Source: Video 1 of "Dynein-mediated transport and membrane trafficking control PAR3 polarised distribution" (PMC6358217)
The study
The authors measure where the polarity protein PAR3 sits along the oocyte membrane during stages 8-10 of oogenesis, and test what the cytoskeleton, motors and membrane trafficking do in it.

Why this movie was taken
It is a photobleaching (FRAP) experiment on a cultured living egg chamber at stage 9A, with no drug mentioned. PAR3-GFP (grey; brighter means more PAR3) is expressed in the germline, that is the oocyte and its nurse cells (Tub67c-GAL4; UASp PAR3-GFP). After six pre-bleach images, a laser bleaches the GFP in all the nurse cells and at the oocyte's anterior membrane, the side touching the nurse cells, so that PAR3 already elsewhere in the oocyte can be followed apart from new PAR3 arriving from the nurse cells. Single panel, spinning disk confocal, 40x objective. Scale bar 20 µm. "Recovery" labels frames after bleaching. The clock in the last frame reads 6800 sec, perhaps cut off at the edge; the paper says recovery was followed for around 1400 s, so the timing is unsure.

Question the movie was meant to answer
Does the PAR3-GFP signal change at the anterior and posterior membranes of the oocyte after bleaching, and if so how?

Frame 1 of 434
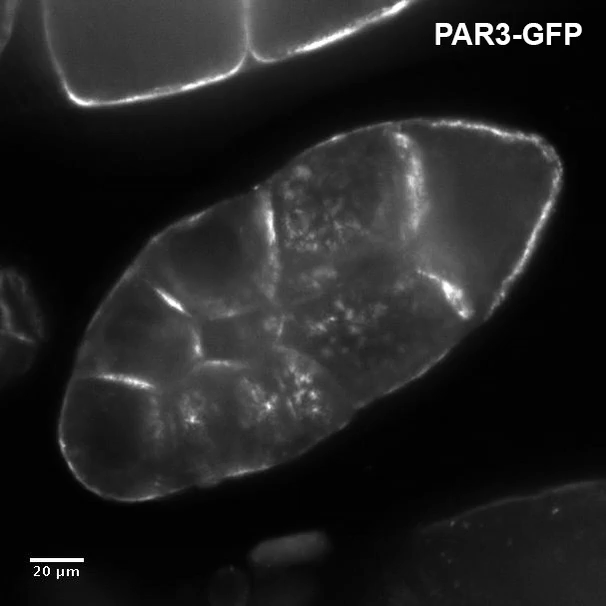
This egg chamber is a germline syncytium: nurse cells make RNA and protein and pass them through ring canals into the oocyte at the posterior end, while an unlabelled follicle epithelium surrounds them all. PAR3 (Bazooka) is a cortical scaffold. In earlier work it marks the anterior and lateral oocyte cortex, while PAR-1, a kinase that phosphorylates PAR3 and weakens its cortical binding, occupies the posterior; PAR3 disappears from there slightly later than its partners aPKC and Par-6 [PMC8791603].

Before bleaching, PAR3-GFP lines almost the whole oocyte cortex. It forms a thick, strong band where the oocyte meets the nurse cells and a thinner, nearly continuous line around the lateral and posterior membrane. At the posterior pole, the rounded tip opposite the nurse cells, the line is only about 60% as strong as on the flanking posterior-lateral cortex. PAR3 is therefore reduced but not cleared there, although a folded or tilted membrane could also weaken the line and GAL4-driven expression may exaggerate the remainder. The anterior band may combine oocyte and nurse-cell membranes, which lie too close to separate here. Its central gap could be a ring canal or a tilted membrane. Nurse cells carry PAR3 on their shared borders and in cytoplasmic clusters of unknown identity. The oocyte cytoplasm is smooth and brightest beside the anterior membrane, partly perhaps from the band's haze.

This still image cannot show whether the cortical pools are static or exchanging. Bleaching the nurse cells and anterior membrane will make most new anterior signal report unbleached PAR3 from within the oocyte, and any posterior loss may reveal its source.

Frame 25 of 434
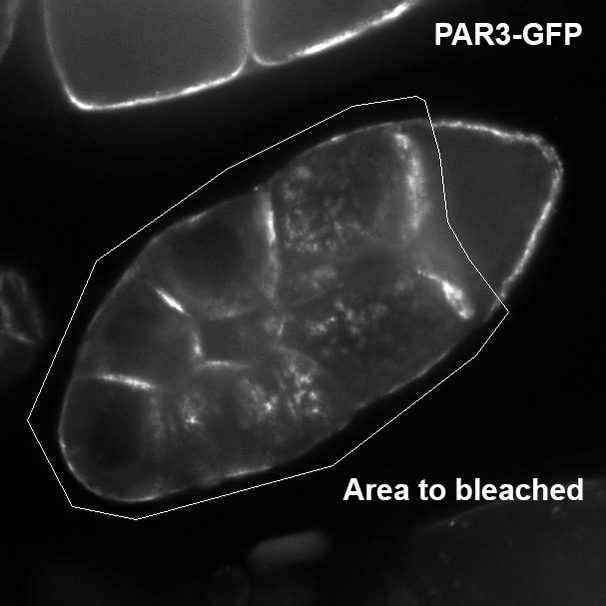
PAR3 is at an apparent steady state before the bleach: the anterior band, the thinner posterior-lateral line and the nurse-cell borders and clusters show no clear net change. Imaging alone has therefore not noticeably depleted either cortical pool, but a constant level fits both a static scaffold and one whose PAR3 molecules bind and leave at equal rates.

The outlined region, still fluorescent, covers the nurse cells, the anterior oocyte membrane, a strip of adjoining oocyte cytoplasm and the nearest ends of the lateral cortex. The oocyte will keep fluorescent PAR3 on its posterior and most of its lateral cortex, and in the remaining cytoplasm. Early anterior return could thus come by cytoplasmic diffusion or transport, or along the membrane. Posterior dimming alone would not prove movement to the anterior, since imaging can also bleach GFP; the unbleached neighbouring egg chamber offers a comparison.

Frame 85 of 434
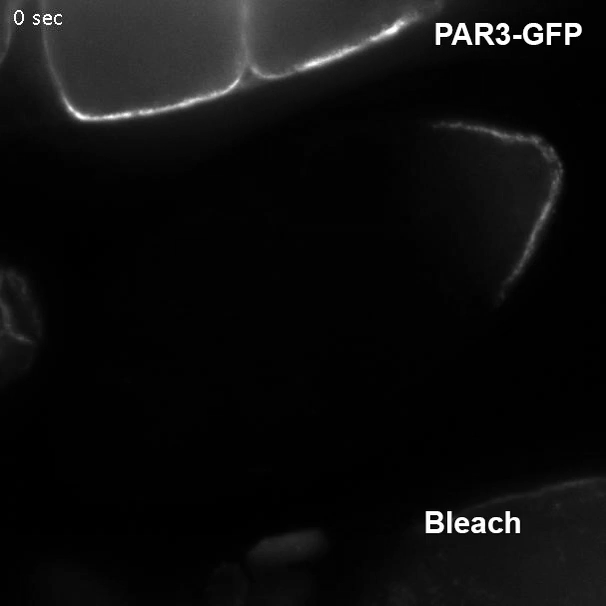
The bleach has erased GFP fluorescence from PAR3 in the nurse cells and along the anterior oocyte membrane; the protein itself presumably stays in place, only dark. The oocyte keeps fluorescent PAR3 on its posterior and most of its lateral cortex, ending close to the bleach boundary, so this pool did not spread noticeably along the membrane during the bleach.

The oocyte cytoplasm has also lost signal well outside the outlined area, in a gradient: little is left near the anterior and roughly 40% remains beside the posterior-lateral cortex. Some PAR3 molecules may have wandered into the laser zone, or scattered bleaching light may have reached beyond it. The remaining cortical line is at about half its earlier strength and has lost least at the posterior pole, farthest from the outline, which fits either explanation. Part of that drop is only imaging, because the unbleached neighbouring egg chambers are also about a tenth to a quarter dimmer in this image.

The posterior-lateral cortex is the most concentrated fluorescent pool left for any early anterior recovery. The cytoplasm is much dimmer but fills a large area, so it remains a substantial second reserve.

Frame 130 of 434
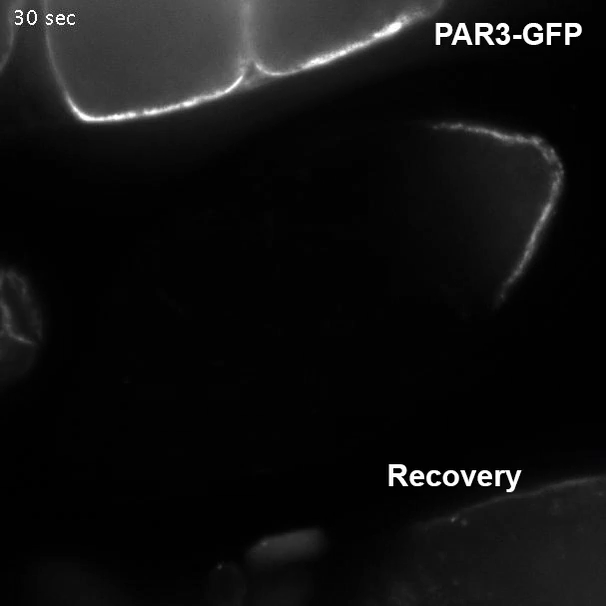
PAR3 has not detectably returned to the anterior oocyte membrane 30 seconds after the bleach by the movie's clock, and the nurse cells also remain dark. The posterior-lateral cortex still holds its fluorescent PAR3 over the same extent. It looks about 30% brighter than just after the bleach, but the neighbouring egg chambers brighten by a fifth to a quarter, so most of this is an imaging change and not new PAR3 binding. With the neighbours back near their earlier level, this cortex carries about 60% of its pre-bleach PAR3 signal, and the posterior pole about three quarters.

The fluorescent cortical line still ends at about the same places, so PAR3 is not spreading rapidly along the membrane; slow diffusion over a few micrometres could go unnoticed in this time. The oocyte cytoplasm keeps a graded glow, about three times stronger beside the posterior-lateral cortex than near the anterior, with no visible stream or particles heading anteriorly. Most cortical PAR3 therefore probably stays bound for longer than tens of seconds, or leaves in amounts too small to see. The dark nurse cells are expected even if synthesis continues, because new GFP generally needs many minutes to fold and become fluorescent.

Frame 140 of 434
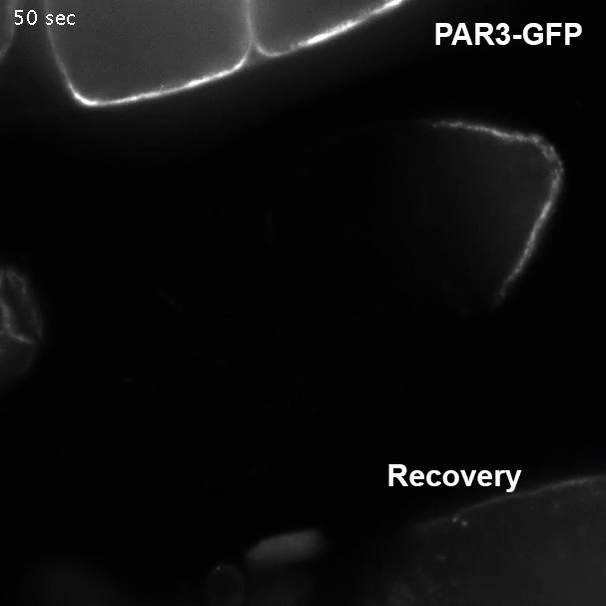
PAR3 has still not measurably returned to the anterior oocyte membrane at 50 seconds, and the nurse cells stay dark. The posterior-lateral cortex keeps its fluorescent PAR3 at about the same strength and extent, consistent with a mostly stable bound pool or exchange too slow to see yet. A very faint trace continues the lateral line toward the anterior, but it was equally strong at 30 seconds. It is therefore more likely residual fluorescence at the edge of the bleach than PAR3 newly arriving at bleached cortex or spreading along the membrane.

The neighbouring egg chamber moves about 5 µm away within the last ten seconds while this oocyte barely shifts. It was probably nudged by residual muscle sheath or settled in the dish, and its cell borders look sharper because a different plane is now in focus. Its brightness is therefore a poorer control for imaging loss across this step.

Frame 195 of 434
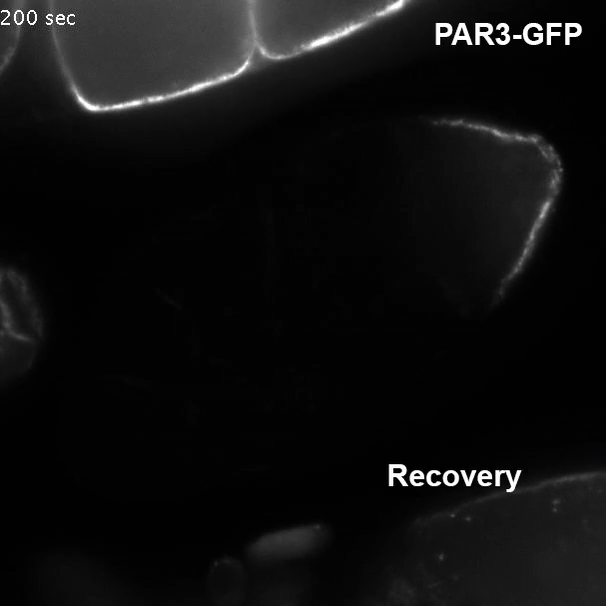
PAR3 may be starting to return to the anterior oocyte membrane by 200 seconds. A very faint line, barely visible at 50 seconds, has become somewhat longer and more persistent about where the anterior band lay before the bleach. The evidence is still weak, because the line is close to background and some bleached nurse-cell borders are about as faint.

If it is real, the oocyte is probably supplying PAR3 through its cytoplasm. The fluorescent lateral cortex has not advanced, and the trace beyond its end noted at 50 seconds has not grown, which weakens the idea of spread along the membrane. The remaining cytoplasmic glow and slow release from the posterior-lateral cortex are both possible sources.

The posterior-lateral cortex keeps its extent and nearly all its signal, within a few per cent of its level at 30 seconds. The posterior pole looks slightly thinner and patchier. PAR3 could be unbinding there, although modest photobleaching or focus drift would look similar. Most of the cortical pool stays bound for minutes.

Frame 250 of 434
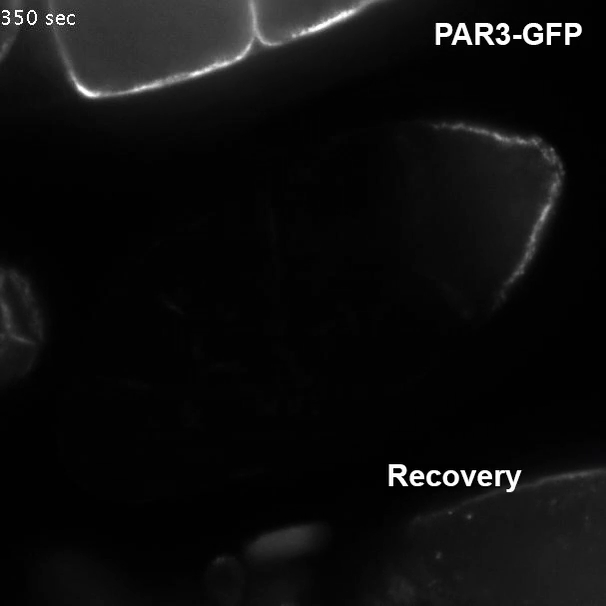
PAR3 return to the anterior oocyte membrane remains slow and barely detectable at 350 seconds. The faint line where the anterior band lay persists and may be slightly longer, but it is nowhere near its pre-bleach strength. Faint nurse-cell borders are about as visible, so the line could include residual unbleached GFP, a little recovered GFP fluorescence or nurse-cell PAR3, and not only PAR3 supplied by the oocyte.

The oocyte still holds PAR3 along the same stretch of posterior-lateral cortex. Its line is about 8% dimmer than at 200 seconds, on both flanks and at the pole alike. The neighbouring egg chamber dims by a similar amount, so this is no evidence of unbinding. The bright line has not advanced over the bleached lateral cortex, so spread along the membrane remains limited over nearly six minutes.

If PAR3 is moving anteriorly, the cytoplasm is still the likelier route. Its glow keeps a clear slope, bright posteriorly and weak anteriorly, with only a slight rise at the anterior end and no visible directed flow. Cytoplasmic PAR3 therefore seems to cross tens of micrometres slowly.

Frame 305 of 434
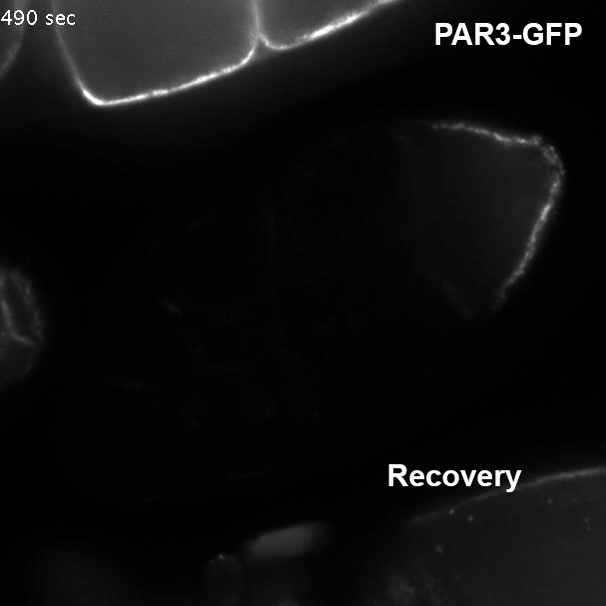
PAR3 exchange stays slow in this oocyte between 350 and 490 seconds. The anterior membrane shows only a very faint line, perhaps slightly more continuous but still about 5% of its pre-bleach strength. Some nurse-cell outlines are also just visible, including ones well away from the oocyte. A little GFP signal may therefore be recovering, or have survived the bleach, within the nurse cells, so the anterior trace cannot be credited to oocyte PAR3 alone.

The two flanks of the posterior-lateral cortex keep their granular PAR3 lines at the same brightness and extent. The posterior pole, already the weakest part, loses about a tenth more of its peak signal while the flanks do not. PAR3 may be leaving the pole preferentially, as expected where PAR-1 acts, though the line there is doubled and uneven and a small focus change could contribute. The line's ends hold their places, so most of this PAR3 probably stays bound and does not slide far along the membrane over eight minutes.

The neighbouring egg chamber moves back and forth, which favours muscle-sheath contractions over my earlier alternative of settling in the dish.

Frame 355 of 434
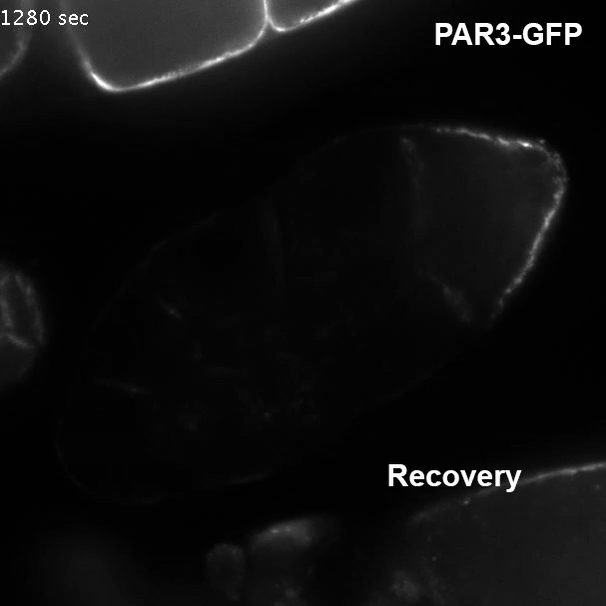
PAR3 is now returning detectably to the anterior oocyte membrane, though slowly: by 1280 seconds its upper and lower stretches form recognisable lines that strengthened gradually from about 560-680 seconds, while the centre stays faint. They reach only about a tenth of pre-bleach strength. This supports my tentative reading at 200 seconds that recovery was beginning.

The oocyte is probably one supplier, since the anterior line has regained more than twice the fraction that a well-focused nurse-cell border has. The oocyte's cytoplasmic glow has also filled in toward the anterior while staying level posteriorly, as slow spread through the cytoplasm would produce. Nurse-cell outlines and a few clusters have also become clearer, including far from the oocyte, which is more easily explained by newly matured GFP or PAR3 redistributing from unbleached planes. Delivery from nurse cells, or their own adjoining membranes, could therefore add to the anterior signal.

The posterior-lateral cortex does not weaken as a whole. One flank becomes patchier without losing signal and the other holds its level, whereas the posterior pole drops by a further eighth or more. Slow, selective unbinding at the pole would fit; general imaging loss would not spare the flanks, though local refocusing could contribute. The bright line has barely advanced, so a cytoplasmic route still looks likelier than membrane spread.

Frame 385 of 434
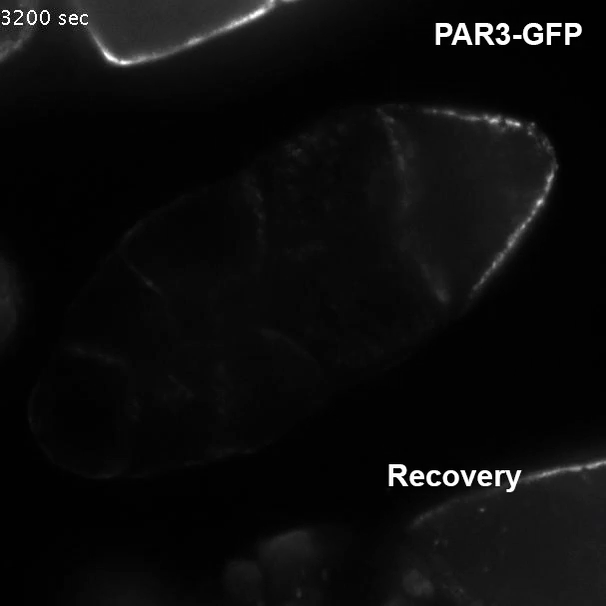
The oocyte's anterior membrane keeps regaining PAR3. Its upper and lower stretches strengthen by 2300-2600 seconds and form a nearly continuous line by 3200, still weaker than before the bleach. Images are minutes apart after 1400 seconds, so this need not be faster recovery. At 2600 seconds the anterior line has regained about 14% of its pre-bleach strength against 5% for a well-focused nurse-cell border, making an oocyte contribution more likely. Slow unbinding from the posterior-lateral cortex followed by cytoplasmic diffusion, or motor-driven transport along microtubules, could supply it; no moving particles distinguish these routes.

Nurse-cell borders and clusters also become plainer, but the egg chamber shifted and refocused between 2600 and 3200 seconds, so only part of that gain may be new signal. Newly matured PAR3-GFP from nurse cells therefore remains a second possible source.

The posterior-lateral flanks keep distinct PAR3 lines, with only slight loss before the refocus. The posterior pole stays weak: at 2600 seconds its line has about half the peak signal it had soon after the bleach. The flank pool is therefore long-lived, while the pole is the one cortical site losing PAR3 clearly as the anterior gains it. The pole is too small and dim to account for that gain by itself with confidence.

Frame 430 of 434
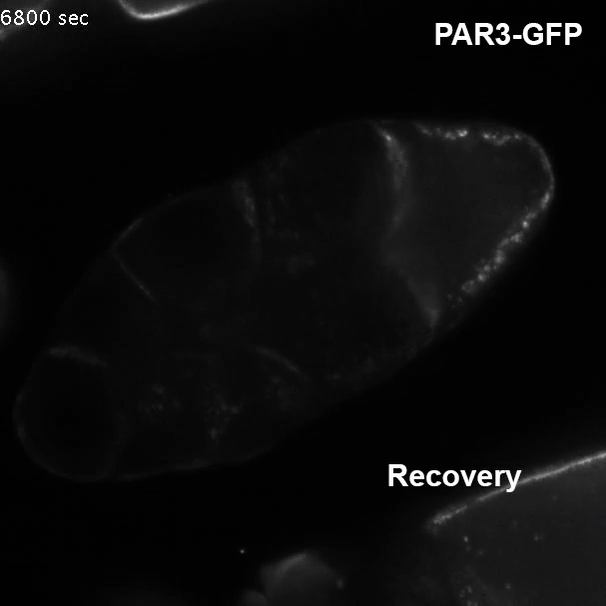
The oocyte is redistributing PAR3: its anterior membrane keeps gaining signal, most clearly along the upper stretch, now nearly 30% of its pre-bleach strength, while the lower stretch gains little. Meanwhile both posterior-lateral flanks weaken. From about 4400 seconds their lines look increasingly beaded, and by 5600-6800 they are separate clusters with gaps, some in a wider band slightly inside the cell edge. Their peak signal falls by about a third from 3200 seconds, while a neighbouring egg chamber's cytoplasm stays level, so imaging loss alone is a poor explanation. The oocyte cytoplasm meanwhile becomes almost even from posterior to anterior.

PAR3 probably unbinds slowly between more stable, perhaps oligomeric, clusters and rebinds anteriorly. Endocytosis could also produce inward-lying clusters, but so could a tilted or wrinkled membrane, or declining health in long culture. The posterior pole loses its beaded, doubled appearance and by about 5000 seconds keeps only a thin, smooth line, so PAR3 is depleted but not cleared there.

Nurse-cell borders and clusters also strengthen, so newly fluorescent nurse-cell PAR3 probably contributes to the anterior signal, and the posterior-to-anterior transfer remains an inference.

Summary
PAR3 in this egg chamber behaves as a cortical scaffold with a long-lived bound pool and a slowly mixing cytoplasmic pool. Before the bleach it was strongest where the oocyte meets the nurse cells, thinner along the posterior-lateral flanks and weakest at the posterior pole. The bleach darkened the nurse cells and anterior membrane, and the oocyte cytoplasm dimmed in a gradient. It left the posterior-lateral cortex, at about 60% of its earlier signal, as the most concentrated fluorescent source. Anterior PAR3 was undetectable at 30 s, doubtful at 200 s, recognisable by 1280 s and nearly continuous by 3200 s; at 6800 s its upper stretch reached nearly 30% of pre-bleach strength and its lower stretch less. The flanks held their signal past 1400 s, while the pole's fell to about half by 2600 s. The flanks then beaded and weakened from about 4400 s. PAR3 probably unbinds slowly, crosses the cytoplasm and rebinds anteriorly, while the nurse cells, whose borders also recovered faintly, may add newly fluorescent protein. Motor transport is neither shown nor excluded. The clock steps regularly in three blocks and is not cut off; the second block ends at 1400 s, like the paper's recovery period.

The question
Yes, partly answered. The anterior membrane regains PAR3-GFP slowly and incompletely: absent at frame 130, doubtful at 195, clear at 355 and stronger at 430. By 2600 s it had regained about 14% of its earlier strength, against 5% at a well-focused nurse-cell border, so the nurse cells alone are an unlikely explanation. The posterior change depends on place. The posterior pole declines from the first minutes, while the flanks hold until about 4400 s and then lose about a third of their peak signal; a thin line remains at the pole. This pattern fits PAR3 moving from posterior to anterior within the oocyte, but does not prove it. Nurse-cell recovery, refocusing and possible declining health in culture all confound it. Neighbouring egg chambers dim too little to explain the losses at the pole or, later, on the flanks.

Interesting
1. The posterior pole loses PAR3 before its flanks do, ending as a thin smooth line while the flanks break into clusters, some lying inside the cell edge. PAR-1 acting at the pole could release PAR3 there; the late clusters could reflect stable oligomers, endocytosis or culture stress. I am confident of the pattern, not its cause, and focus changes affect the pole. Test with z-stacks, a membrane dye, PAR3 that PAR-1 cannot phosphorylate and oligomerisation-defective PAR3.

2. The anterior membrane recovers while the short bleached lateral stretch beside it, about 12 µm long, stays dim, even next to bright cortex. Anterior cortex may capture PAR3 preferentially, with little lateral diffusion. Moderately sure, because nurse-cell membrane may contribute to the anterior signal. Test by photoactivating posterior PAR3 in the oocyte alone and comparing both sites.

3. Oocyte cytoplasmic PAR3 dimmed well beyond the bleached region, yet the resulting gradient lasted many minutes and was nearly even only by 6800 s. This suggests slow movement through the cytoplasm, perhaps by binding or as large assemblies, and argues against a fast soluble pool. Fairly sure of the lasting gradient; stray laser light and haze from the cortex could have shaped it. Test by bleaching a small cytoplasmic spot, with fixed egg chambers as a control, and by fluorescence correlation spectroscopy.

